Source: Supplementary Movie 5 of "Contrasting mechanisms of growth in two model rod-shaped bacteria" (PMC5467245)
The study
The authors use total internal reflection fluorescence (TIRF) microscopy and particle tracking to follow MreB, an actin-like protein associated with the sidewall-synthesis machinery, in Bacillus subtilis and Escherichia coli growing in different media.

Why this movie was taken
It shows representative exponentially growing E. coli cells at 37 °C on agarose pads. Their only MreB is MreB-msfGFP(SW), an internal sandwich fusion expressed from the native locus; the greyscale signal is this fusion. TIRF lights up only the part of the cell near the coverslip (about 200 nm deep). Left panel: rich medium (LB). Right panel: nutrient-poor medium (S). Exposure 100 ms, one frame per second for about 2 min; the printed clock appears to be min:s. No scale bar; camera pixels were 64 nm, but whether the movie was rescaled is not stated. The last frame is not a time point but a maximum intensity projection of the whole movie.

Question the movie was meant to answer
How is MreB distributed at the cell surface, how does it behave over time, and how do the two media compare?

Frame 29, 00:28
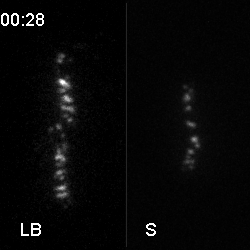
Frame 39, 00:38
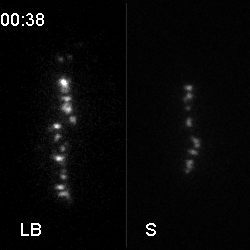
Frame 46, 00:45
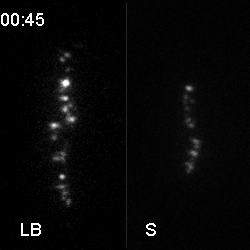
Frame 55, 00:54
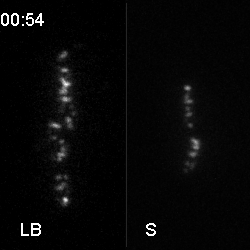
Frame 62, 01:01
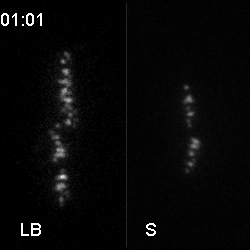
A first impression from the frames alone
Two bright MreB assemblies near cell poles break into distant spots faster than circumferential transport allows. Seen: the compact bright patch on the lower rod at 00:24 is replaced by 00:27 by two dim, well-separated spots. At 01:36-01:39 the thin bar on the facing end of the upper rod, static for over 10 s, also gives way to two dim spots. In both cases total brightness appears to drop. Inference: at the 20-30 nm/s measured elsewhere in this movie, two oppositely moving filaments would separate by less than about 0.2 µm in 3 s, well short of the apparent gaps (around half a micrometre if pixels were not rescaled). Breakage, partial depolymerisation or loss from the middle fits better than sliding apart. The repeat near two different poles makes a one-off accident less likely, and suggests that filaments entering polar curvature may be destabilised. Dim flanking filaments hidden by the bright core remain an alternative.

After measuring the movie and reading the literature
One patch crossing, one sudden patch loss
Of two MreB patches thought to snap apart near E. coli cell ends, one is two ordinary patches meeting and separating at normal speed, and the other is a single small patch's worth of signal vanishing within one second between two dim spots that stay.

What could not be shown comes first. A link between sudden loss and cell poles fails a firm test: 3 of 3 strong and 5 of 7 abrupt LB losses lie near rod ends, but matched for brightness this gives P = 0.04 and 0.056, post hoc, from one pair of rods, with two of the three at one pole. The S panel's location test was invalid, B. subtilis was too noisy, and no other E. coli TIRF movie exists. Mechanism is untested at one frame per second.

MreB forms short membrane filaments that travel around the girth of a rod as wall is built. The first reader saw two bright assemblies at facing cell ends each replaced by two dim spots, and proposed breakage. Measurement splits this into two unrelated events.

The first (00:24-00:27) is an encounter. Two spots are already resolved ten seconds earlier; they approach, overlap and separate, drawing an X in the kymograph. The gap closes at 48 nm/s and opens at 61-67 nm/s, about 24-33 nm/s each, matching the paper's ~30 nm/s. Over the three seconds at issue it grew about 0.2 µm, just what transport allows; the reader had treated an overlapping pair as a point. Signal rises as smoothly as it falls; overlap plus stronger excitation under the axis is my inference. Passing and rebounding cannot be told apart. The authors report crossings in 7% of 312 traces.

The second (01:36-01:37) is a real sudden loss, one event. Between consecutive frames the bar's centre drops 53%, the largest one-frame fall on the LB rods. The lost light is one compact spot, sigma about 2 px in both directions, with no like change a frame earlier. Registration, sharpness and neighbours are steady. So nothing flew apart; a middle spot vanished and exposed its neighbours, the alternative the reader had kept open. Against a clean loss, the right flank fell 14% and the middle partly refilled within two seconds, and three patches were never resolved beforehand. A single filament losing its middle therefore stays possible.

In print, the nearest work is in B. subtilis: MreB subunits stay bound ~128 s and filament unbinding is discussed; disappearing RodA and PbpH spots are described. Exclusion of E. coli MreB from poles is established. The source text and figures I viewed show no abrupt loss. The shared breakage mechanism is not supported. What remains is one abrupt patch loss, of modest interest.

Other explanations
(a) Event 1 as breakage or loss from the middle: contradicted by two spots before the merge, normal speed and gradual fall. ~5%.
(b) Event 2 as one ~0.7 µm filament losing its middle: the unresolved bar before, the 14% right-flank loss and partial refilling leave this open. ~20%.
(c) Event 2 as sliding apart: the middle is lost in one frame, and the 9-15 unit gain at x 68-69 is far smaller than the loss (peak ~62 in the same profile). <3%.
(d) Focus, stage or illumination glitch: steady shift, sharpness and neighbours. ~3%.
(e) Photobleaching: whole-rod signal 146.7k to 147.9k; a many-fluorophore patch should not bleach in one step (inference). ~2%.
(f) Jump of the patch to the brightening patch at (113,72): that patch rises in the control difference too, and its box gains ~350 against ~2,280 lost. ~3%.

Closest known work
Nearest for event 1: PMC5467245 (source, opened): crossings, 7% of traces; same phenomenon, nothing new left.
Nearest for event 2: PMC11208587 (opened, passages): B. subtilis MreB subunit lifetime ~128 s, read partly as filaments unbinding from the membrane. Left as new: one direct view in E. coli of a whole spot's signal lost in <=1 s; other species, n = 1.
PMC7468405 (opened, passages): B. subtilis RodA and PbpH spots move or stay and then disappear; MreB trajectories ~8 s; cites Olshausen 2013 for filaments blocking one another.
PMC6355991 (opened, passages): sub-diffraction MreB filaments with little monomer turnover, which fits an en-bloc loss.
PMC6052060 and PMC7719821 (opened, passages): E. coli MreB depleted or excluded from poles; localisation, not loss events.
PMC5854468, PMC7089770: search results only, not opened.

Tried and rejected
Focus or stage artefact at 97 to 98: rejected. Spliced or duplicate frames: only frame 101 stands out. Two-Gaussian fits of event 2 after frame 97 jumped to a neighbouring streak; replaced by profile and 2D differences. Pole enrichment: nominal binomial p 0.03 weakened to 0.04-0.056 when matched for brightness; not claimed. S panel: 1 abrupt loss in 812 patch-frames, but I set the rod ends wrongly (98 and 185; the projection shows about 83 and 171), so its location test is invalid and was not rerun. B. subtilis one-frame drops: uninformative. One script stopped on an index error after its first results; the rest was rerun in a check.

